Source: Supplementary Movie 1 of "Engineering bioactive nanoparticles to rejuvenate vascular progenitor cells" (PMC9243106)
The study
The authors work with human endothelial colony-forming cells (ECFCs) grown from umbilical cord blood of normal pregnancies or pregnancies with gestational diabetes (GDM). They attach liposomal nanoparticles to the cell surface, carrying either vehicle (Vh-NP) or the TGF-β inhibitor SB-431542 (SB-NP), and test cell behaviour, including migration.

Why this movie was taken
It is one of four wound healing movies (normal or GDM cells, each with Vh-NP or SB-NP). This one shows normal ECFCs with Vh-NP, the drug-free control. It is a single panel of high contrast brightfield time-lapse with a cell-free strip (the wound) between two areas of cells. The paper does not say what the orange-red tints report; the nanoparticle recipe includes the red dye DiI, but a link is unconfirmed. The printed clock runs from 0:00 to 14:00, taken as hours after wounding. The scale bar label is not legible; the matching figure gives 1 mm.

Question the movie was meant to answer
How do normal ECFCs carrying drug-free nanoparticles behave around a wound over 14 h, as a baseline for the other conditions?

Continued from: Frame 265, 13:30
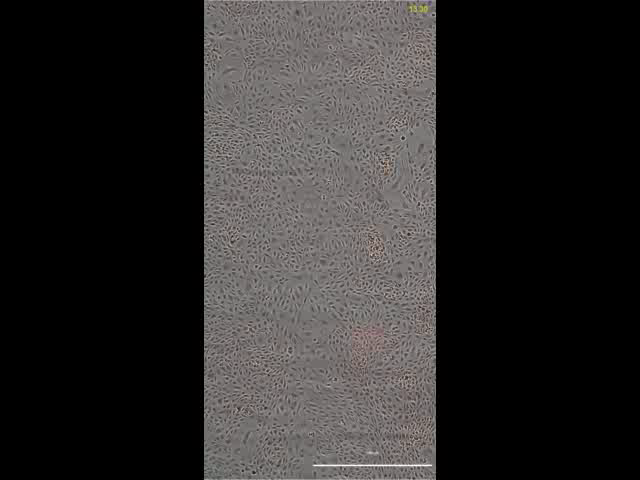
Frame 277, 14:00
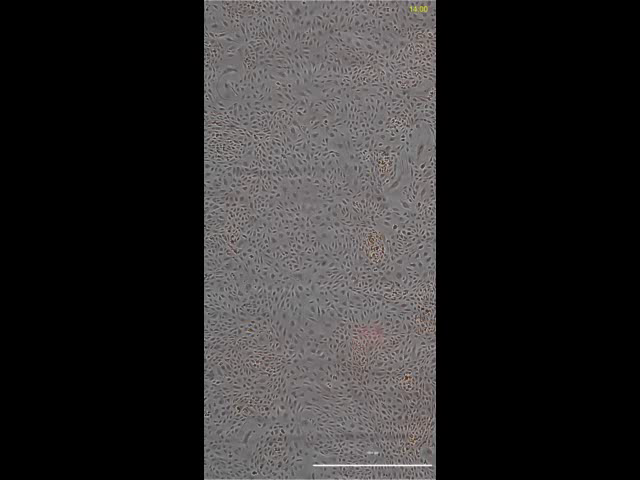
The joined sheets keep remodelling as a sparse, continuous layer. No cell-free strip reopens, and rows flanking the seam still move inward at roughly 7-12 µm per hour, so contact inhibition has not yet brought the former edge cells to rest. Packing along the centre of the former wound climbs to about three-quarters of that in the flanks, whose own counts stay level. The zone is therefore really filling, not just looking sharper.

Turnover continues. The dark, round cell in the sparse upper right sheet loses that form, and what look like two small profiles lie in its place, supporting division over death. The tight pair in the former gap near mid-height also flattens into the layer, as respreading daughters would, while a new dark, round cell appears beside the oval nest.

As a baseline, normal ECFCs carrying drug-free nanoparticles covered a roughly 0.4–0.45 mm wound: cells first lay across it around 8:00-8:30, and the last pockets were nearly gone by 13:00. Each side advanced at 11-12 µm per hour early and 15-20 later. Cohesive migration did most of this, with probable divisions alongside.

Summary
Normal ECFCs closed this wound as two cohesive sheets. Losing neighbours on one side probably released edge cells from contact inhibition, so Rac-driven protrusion and integrin traction could pull them outward while VE-cadherin junctions coupled the followers. None of these molecules is visible here; the movement is.

At 0:00 the margins were nearly straight and the gap was roughly 0.4-0.45 mm, if the bar is 1 mm. Both sides began to creep in the first hour, then advanced at 11-12 µm per hour each until 3:00 and 15-20 later. The mean gap shrank to about 280 µm at 4:30 and 180 µm at 7:30. Motion began in the rows near the wound and spread backwards, reaching rows 400-600 µm behind both margins by about 10:00. The fronts kept shallow bulges, without lasting leader-led fingers. Cells first lay across the upper wound around 8:00-8:30; by 10:30 only short pockets remained, nearly gone by 13:00. At 14:00 the centre was about three-quarters as densely packed as the flanks and still filling, with rows beside it still flowing inward. Rounded cells replaced by two flattening profiles, as at 6:30-7:30 and 8:30-9:00, suggest division alongside migration, which did most of the closing.

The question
Normal ECFCs carrying drug-free nanoparticles migrate collectively from both sides, quicken modestly after 3:00, join piecemeal from about 8:00 and cover the wound by about 13 h. The movie answers this clearly as a description of this one culture: 0:00, 4:30 and 7:30 show progressive narrowing, 8:30 and 10:30 show crossings and pockets, and 13:00-14:00 show a joined but uneven layer.

As a baseline it is only partial. One field gives no measure of variation, and without cells lacking nanoparticles it cannot show whether the carrier alters migration. In the companion movies, normal cells with SB-NP cover the wound to a similar extent, while both GDM cultures still show a cell-poor strip at 14:00; but these are single fields with different starting widths. Confirmed junctions, contact inhibition and the exact share due to division remain unresolved.

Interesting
1. Compact nests persist in the right sheet, and the oval one is tighter from about 4:00-5:00 onward than its loose precursor at 0:00. They could be proliferative colonies or strongly adhesive cells. I am confident they persist, but unsure why. Clonal labelling, EdU and VE-cadherin imaging would help; DiI fluorescence with particle-free controls would test a nanoparticle link.

2. Large, spread cells occupy sparse patches away from the wound from 0:00 to 14:00, so closure does not even out density. They might be senescent or mesenchymal-like. The patches are clear; cell identity is a guess. Test senescence-associated β-galactosidase, CD31 and αSMA, with and without SB-431542.

3. The sheets keep flowing inward after they meet (13:00-14:00), at much the same speed as just before. Contact inhibition may need crowding as well as touch, since the merged zone is still thin. The flow is measured; the reason is a guess. Longer imaging with nuclear (H2B) tracking could show whether speed falls as density equalises, VE-cadherin imaging would time the new junctions, and mitomycin C could test how much division contributes. A rough count finds rounded cells throughout both sheets, with no clear excess at the fronts.

